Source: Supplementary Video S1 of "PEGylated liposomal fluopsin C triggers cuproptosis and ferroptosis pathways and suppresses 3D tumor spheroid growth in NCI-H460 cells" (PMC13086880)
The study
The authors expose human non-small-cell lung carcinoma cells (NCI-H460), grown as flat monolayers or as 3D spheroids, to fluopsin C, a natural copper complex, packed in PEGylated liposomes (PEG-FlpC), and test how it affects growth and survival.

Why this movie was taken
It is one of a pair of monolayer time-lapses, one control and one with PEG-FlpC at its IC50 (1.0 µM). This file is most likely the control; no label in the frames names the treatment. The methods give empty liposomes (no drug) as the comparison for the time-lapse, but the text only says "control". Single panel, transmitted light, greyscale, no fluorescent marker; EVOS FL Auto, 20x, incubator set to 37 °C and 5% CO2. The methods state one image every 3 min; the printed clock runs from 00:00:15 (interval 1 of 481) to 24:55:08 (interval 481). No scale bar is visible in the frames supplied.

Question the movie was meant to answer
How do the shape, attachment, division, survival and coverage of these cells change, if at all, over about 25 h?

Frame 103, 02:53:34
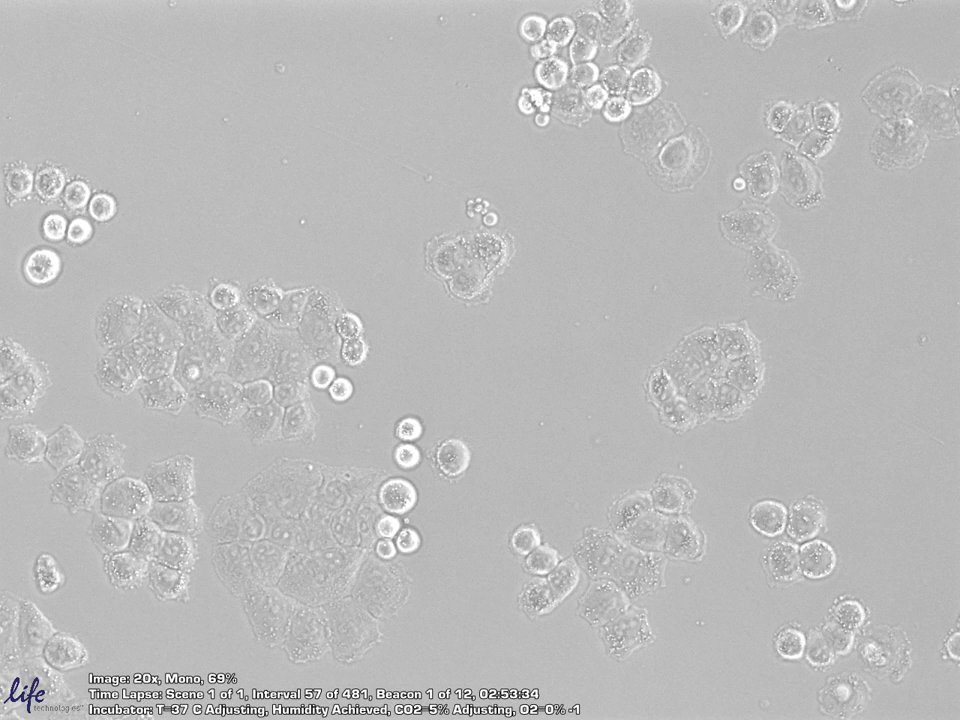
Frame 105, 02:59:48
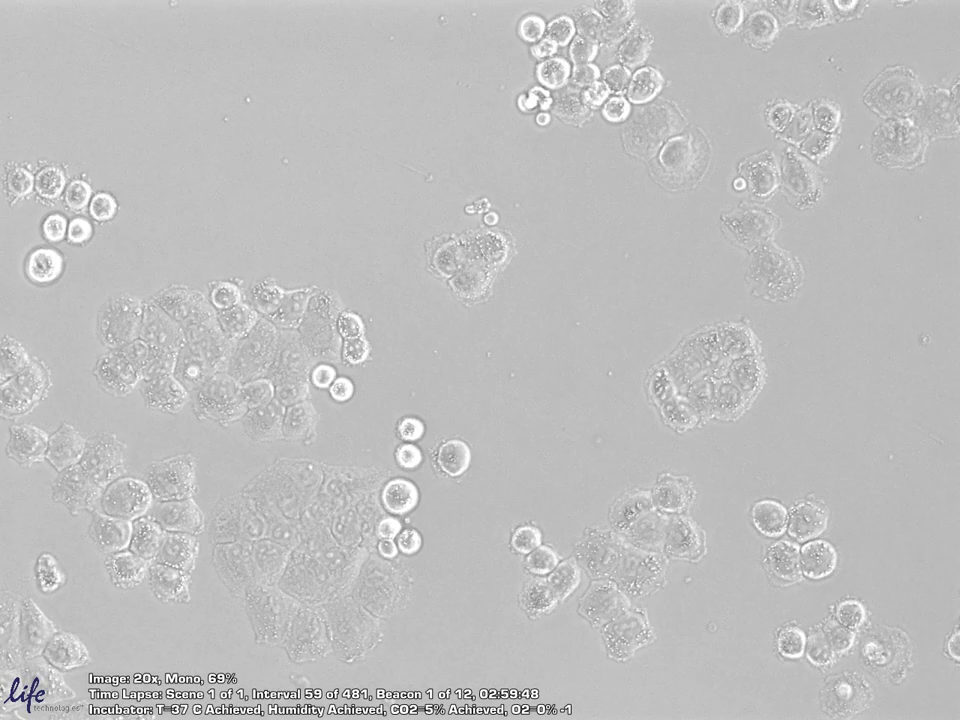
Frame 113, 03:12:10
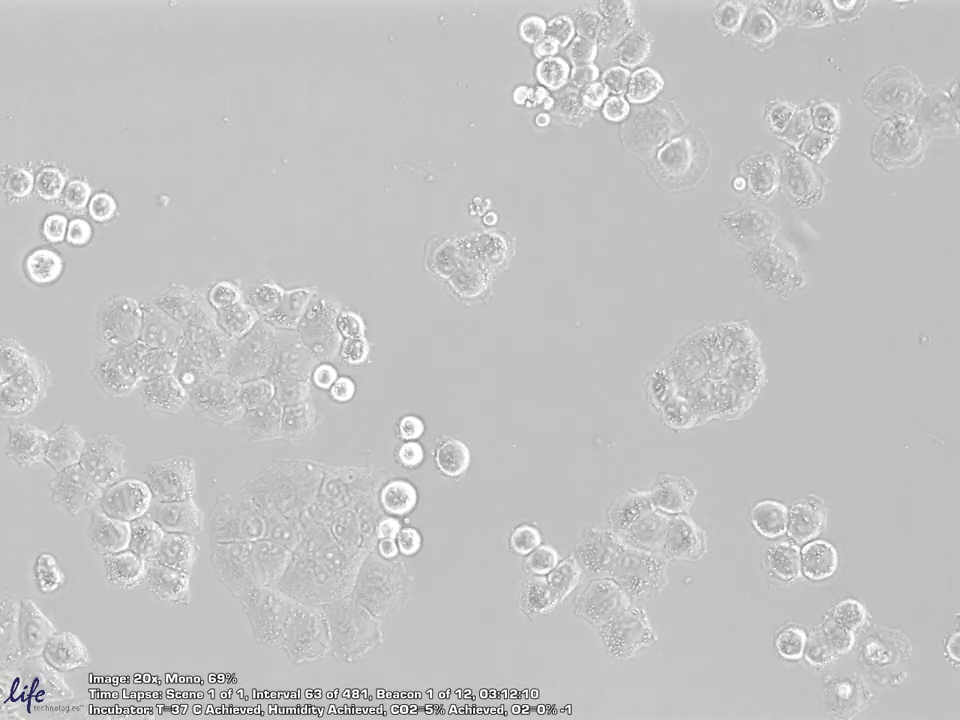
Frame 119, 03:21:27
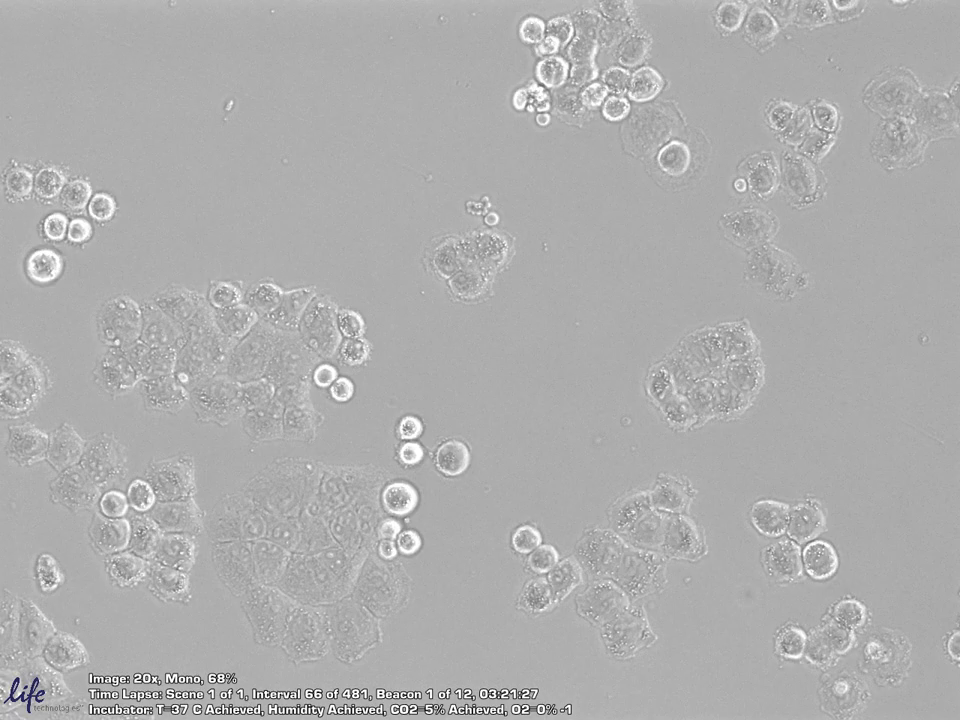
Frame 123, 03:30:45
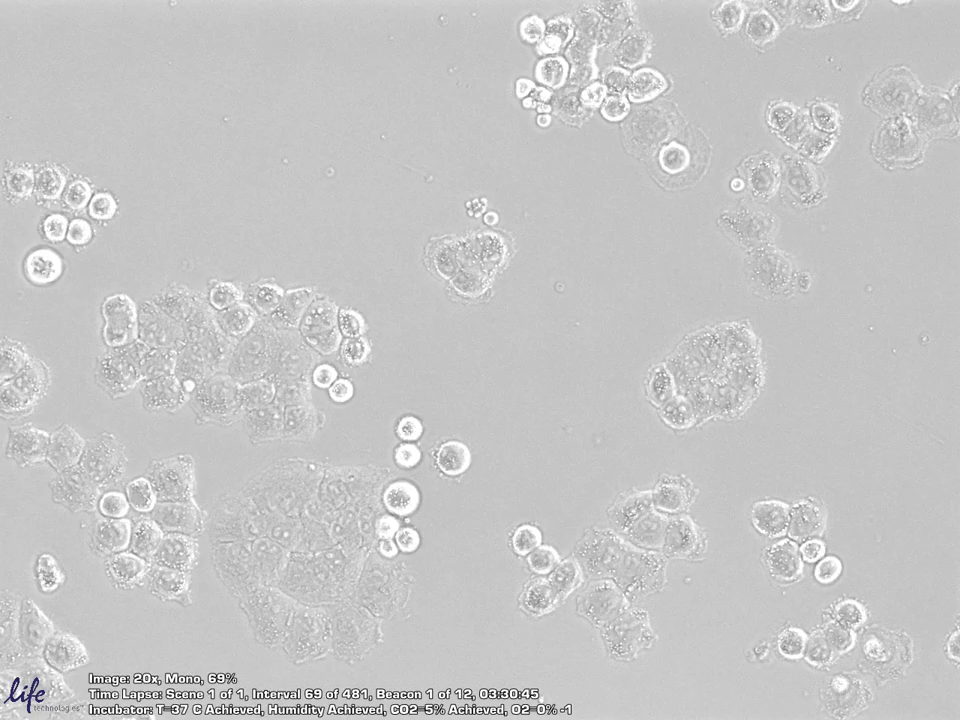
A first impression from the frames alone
Three-way cleavage followed by merging, with uncertain ownership of a very bright small body. Seen: one large sphere yields three small bodies by frame 99. By frame 223 a smooth larger cell lies there, with a very bright small body between it and a daughter of the slow-dividing neighbour. One of the three bodies was already the brightest at frames 105-173. Inference: the persistent small bright cell may be one of the three cleavage products that stayed out of the merger, not a daughter of the slow mitosis as the summary assumes. That would make the event a partial regression: one small, probably aneuploid survivor beside a binucleate or multinucleate cell. Known: multipolar spindles occur in carcinoma cells and often end in partial cytokinesis failure.

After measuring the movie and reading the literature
Three-way cell division seems to close up again
In the probable control film one lung cancer cell (1 event) splits into three and about 3.5 hours later the three pieces come to share one smooth outline, which may be true fusion or only tight packing; the very bright small cell beside them is a daughter of the neighbouring cell, not the third piece.

Said first: whether the three pieces truly fused cannot be proved in unlabelled transmitted light, and the comparison with ordinary sister pairs came out partly against it. What can be settled is the lineage, and the proposed ownership of the bright cell is wrong.

Seen, in one event: at the right rim of the large lower island a flat cell rounds up in the first hour, is three-lobed at frame 81 and is three unequal bodies by frame 87 (02:19:42 at frame 83). All three persist for about 3.5 h, so none is a bleb. The cell above rounds at 87-97, elongates downwards at 177 (05:04:01) and pinches off a very bright lower daughter by 187. At 181-203 this daughter sits beside the older products, one of which (A) is also bright; that coincidence explains the doubt. A then dims and joins C at 205-207, and by 213 (06:06:28) three of three products lie within one smooth oval with the bright daughter outside. This is the refutation the first reader specified. The bright cell is not a small aneuploid survivor of a partial regression.

Inferred: the merged outline is one cell. For this, it stays a round single shape for hours, its area (735-820 px2) is at least the mother's (657 px2), and no septum was seen in the remaining 19 h. Against it, four of four ordinary two-way pairs also joined outlines and were later still two cells. One closed about as fast and showed no septum for about 7.6 h before one became clear. A faint partition is also visible in the three-way case at 217-225. I therefore hold fusion of two or more products at 60% and of all three at 50%. Tripolar spindle, multinucleation, aneuploidy and cause are untested.

No second three-way cleavage was noticed in a coarse survey of this film or a partial one of the treated film. The paper describes the control only as dividing normally; its three main figures, the supplementary figures viewed and the supplement texts do not show the event.

The kind of event is known. Integrin-silenced NCI-H460 cells show tripolar furrowing followed by daughter fusion (PMC3742740), and spontaneous tripolar mitosis with cytokinesis failure gives polyploid MCF10A cells (PMC13325660). What is left is a single example in an unperturbed, probable control culture with late joining. Its main use is a corrected lineage, and a caution that joined outlines in such films do not mean fused cells.

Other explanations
1. Partial regression, bright body as third cleavage product (first reader): about 2%. For: A was bright beforehand. Against: A and the new bright daughter sit side by side at 181-203, then A joins the merger.
2. Compaction without fusion, sisters under one outline: about 35%. For: 4 of 4 ordinary pairs did this, one with no visible septum for hours; partition at 217-225. Against: round single outline for hours, no septum by the end of film.
3. Only A+B merge and C becomes the granular ruffled right edge: about 10% (overlaps with the 60% for two or more). For: C's granules move to that edge. Against: C lies inside the smooth outline at 211-217; merged area exceeds the mother's.
4. Blebbing or death instead of cleavage: about 2%; three spheres last 3.5 h and the product spreads.
5. Encoding, focus or splice artefact: under 1%.

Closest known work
PMC3742740 (opened), nearest: same line, NCI-H460. Alpha5-integrin-silenced cells show tripolar or bipolar furrowing and daughters finally fusing in telophase; control-silenced cells divided normally. Same: three-way furrowing then re-joining in H460. Left as new: one unperturbed (probable control) example with joining about 3.5 h after cleavage.
PMC13325660 (opened): spontaneous tripolar mitosis in MCF10A at about 1-2%, with cytokinesis failure during or after it giving polyploid cells. Differs: cell line, nuclear dye.
PMC6721694 (opened): multipolar division, cytokinesis failure and cell-pair fusion in MGC-803 and MCF-7; spontaneous pair fusion 0.2-0.4%. Differs: heat stress, fusion mainly before multipolar division.
PMC2289843 (opened): prolonged multipolar mitosis and uneven segregation; re-merging not in the passages read.
PMC3071733 (abstract only): fate of multipolar mitosis in chrysotile-exposed lung cancer cells.

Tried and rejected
Radial edge and contours of the small bright bodies failed because halos touch or saturate; only isolated mother and merged outlines kept. Notch-closing speed and absence of a septum were first taken as signs of fusion; a check showed an ordinary pair doing both, so they were downgraded. Two comparison crops missed or shifted, recropped in a check. Nucleus counting on registered averages ambiguous. A check's last panel failed (missing frame number); region re-surveyed in a check. Volume conservation not attempted: heights unknown.

